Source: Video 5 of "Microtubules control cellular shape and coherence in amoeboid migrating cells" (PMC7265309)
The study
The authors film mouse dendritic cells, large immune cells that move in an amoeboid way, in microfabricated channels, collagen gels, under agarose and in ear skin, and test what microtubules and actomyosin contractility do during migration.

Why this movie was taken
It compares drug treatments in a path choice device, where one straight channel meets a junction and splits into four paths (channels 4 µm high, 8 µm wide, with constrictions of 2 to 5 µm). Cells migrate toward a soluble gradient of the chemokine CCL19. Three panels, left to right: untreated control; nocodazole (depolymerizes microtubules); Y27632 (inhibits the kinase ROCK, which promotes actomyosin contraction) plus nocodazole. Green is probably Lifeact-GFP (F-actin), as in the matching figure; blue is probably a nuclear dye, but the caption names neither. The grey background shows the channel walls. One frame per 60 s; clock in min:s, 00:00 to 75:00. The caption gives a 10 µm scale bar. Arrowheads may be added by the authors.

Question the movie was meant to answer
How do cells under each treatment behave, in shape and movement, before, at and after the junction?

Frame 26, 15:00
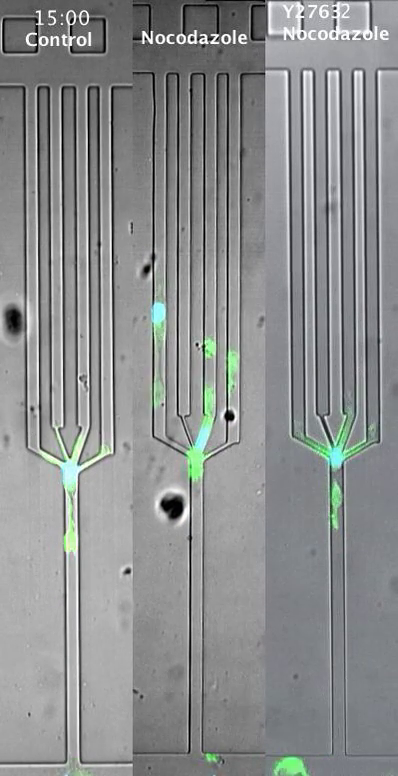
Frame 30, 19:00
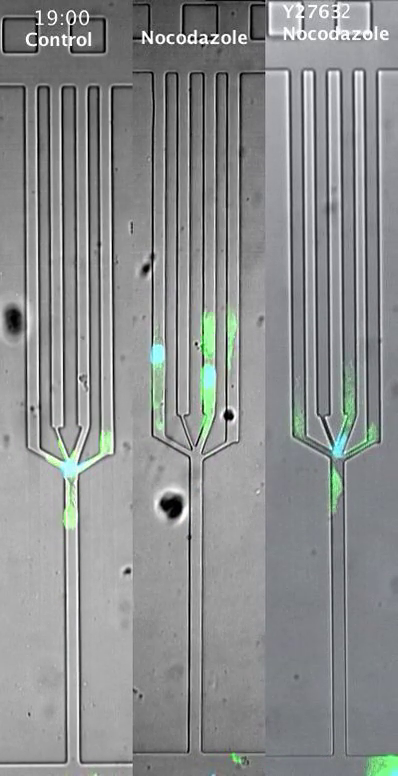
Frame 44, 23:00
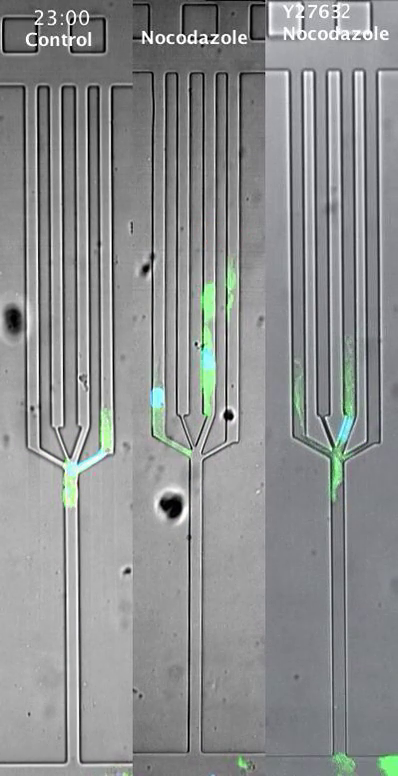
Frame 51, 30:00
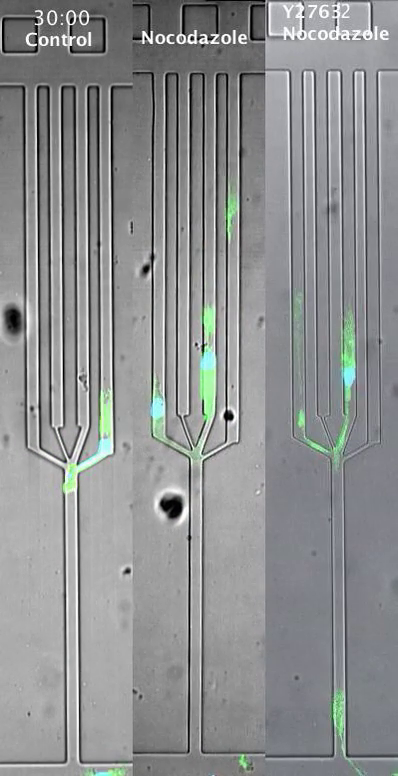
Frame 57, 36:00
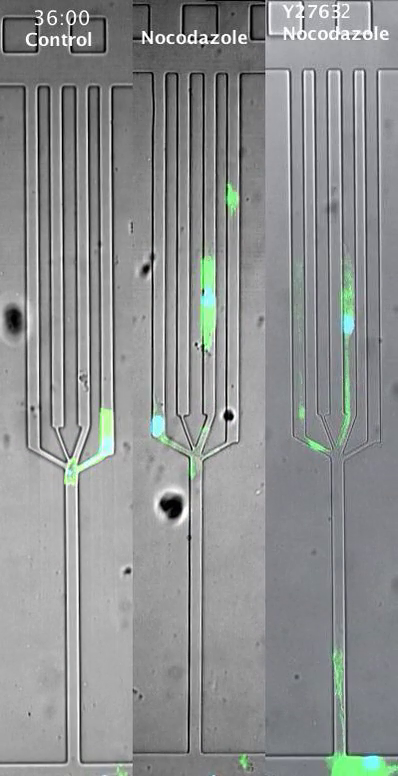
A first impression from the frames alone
The nucleus-free piece is more directionally reliable than the nucleated cell it came from. Seen: with the same drug and neighbouring paths, the nucleated part repeatedly surges, recoils and reverses. The piece with no visible nucleus makes net progress to the exit by 48 min, with one stall and small slip near 36 min. Inference: loss of microtubules alone may not destabilise polarity. Instability may require a long body in which several distant actin or contractile zones compete, or signals tied to the nucleus and centrosome. Cutting the cell down could restore a single dominant front. The notes treat fragment motility and sibling reversals separately.

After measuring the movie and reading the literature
One cell fragment crawls straighter than its parent
In one drug-treated cell that tore in two, the single piece without a nucleus crawled to the exit more steadily than the part with the nucleus, but one pair cannot show why: another nucleated cell in the panel also crawled steadily (the wrong way) and a torn-off piece in a different movie turned fully round.

What is missing comes first: only one fragment and one sibling exist under nocodazole alone, and no movie offers length-matched fragments or centrosome and myosin markers. The cause is therefore untested.

The first reader saw a torn-off, nucleus-free piece of a nocodazole-treated dendritic cell crawl to the exit while its nucleated sibling surged and recoiled. That comparison is real (1 of 1). With author pause frames removed, the fragment's centre covered 308 px net in 344 px of travel between 15 and 48 min (0.90), with one 17 px slip at 34-37 min. The sibling's nucleus scored 0.69 in that window and 0.48 to the end. At matched positions it was 0.86 against 0.65.

One correction is needed. In the stated window the nucleus never slipped more than 15 px, no worse than the fragment. What recoiled was the leading lobe, by up to 80 px. Whole-body reversals came at 46-51 and 65-75 min. The lobe twice looked separate, at 20-22 and 39-42 min, and rejoined. I infer a thin link invisible in this display. A freed fragment has no body to be pulled back to.

The counts point both ways. For a size effect: 3 of 3 nucleated nocodazole cells seen, including one in Video 6, reversed at least once; the fragment never reversed by more than its own length; 3 of 4 fragments over all conditions were steady. Against: the second nucleated nocodazole cell, after turning at 1-2 min, ran away from the exit for 61 min at 0.98, so a nucleus plus microtubule loss does not force oscillation. In Video 9 one Lfc-/- fragment climbed 130 px and returned 168 px, while the other went steadily to the exit. Those had no nocodazole, so they show only that being small and nucleus-free does not guarantee direction. With Y27632 plus nocodazole, fragment and nucleated sibling both moved steadily.

The paper reports motile pieces and direction changes of nocodazole-treated cells, and its Fig. 3h spread is wide enough to contain both 0.90 and 0.48. In what I read, it does not compare fragments with nucleated parts; Figs S1 and S2 were not opened. Loss of persistence under nocodazole through ROCK is known in T cells (PMC2808253), and enucleated amoebae keep persistent movement (PMC12341899).

The best reading is one steady piece beside one typically unstable cell, with release from a tethered body as a possible contributor. The size reading stays at about 10-15%.

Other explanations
1) Small size restores a single dominant front: about 15%. For: fragment 20-60 px, sibling about 80-165 px in clean frames; counts listed above. Against: a long nucleated nocodazole cell at 0.98; 1 of 4 small fragments reverses fully. Untested: matched length.
2) Nucleus/centrosome-tied signals destabilise: about 3%. Untested: no centrosome, myosin or microtubule marker. Against: nucleated 0.98 cell.
3) Tethering: the lobe is pulled back to a body, which a freed piece cannot be. About 40% as a partial cause of the front-recoil difference (overlaps with the others). For: lobe separates in display and rejoins twice. Does not explain the later whole-body reversals. Tension untested.
4) Different path, constriction width or local gradient: about 10%, cannot be excluded; one path each.
5) Artefact (splicing, drift, wrong tracking): about 2%. Pause frames were removed; tracks are visible directly in kymographs. Drift was judged by eye from walls and debris, not measured.

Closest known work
Nearest, PMC7265309 (source, passages and 3 figures opened): same motile pieces and same nocodazole reversals. Left as new: only the persistence comparison of one fragment with its sibling.
PMC2808253 (passages opened): T cells lose migratory persistence under nocodazole through RhoA/ROCK, rescued by Y27632; whole cells, no fragments. It cites Bornens 1989 and Paluch 2005 (shape oscillations in cells and cell fragments), seen as titles only; the latter suggests that fragments are not inherently stable.
PMC12341899 (passages opened): 200 enucleated Amoeba proteus keep long-range persistence; different organism, no nocodazole in what I read.
PMC6841717 (search abstract only): enucleation does not significantly affect amoeba trajectories.
PMC4552846 (search abstract only): anucleate fragments of Dictyostelium and leukocytes bleb vigorously.

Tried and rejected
Sliding 33-min windows and position matching for the nucleus: the fragment still scores higher, so the difference is not a choice of window. This went against the idea that the contrast is only in the front. Sibling whole-mask rear and length were discarded at 31-34, 36-39, 42, 44 and 47 min because other protrusions merged into the mask. First Video 9 inner-fragment track locked on the junction at y about 300 and was redone with a y limit. Gap counts after 36 min in a check included space behind the cell; replaced by run lists. Y27632+nocodazole: fragment moves forward at every step 55-68 min and nucleus at every step 25-61 min, but the fragment's tail was anchored before that, so only about 13 min are free motion. Searches on keratocyte fragments, neutrophil cytoplasts, cell length and cytothripsis gave no direct match.

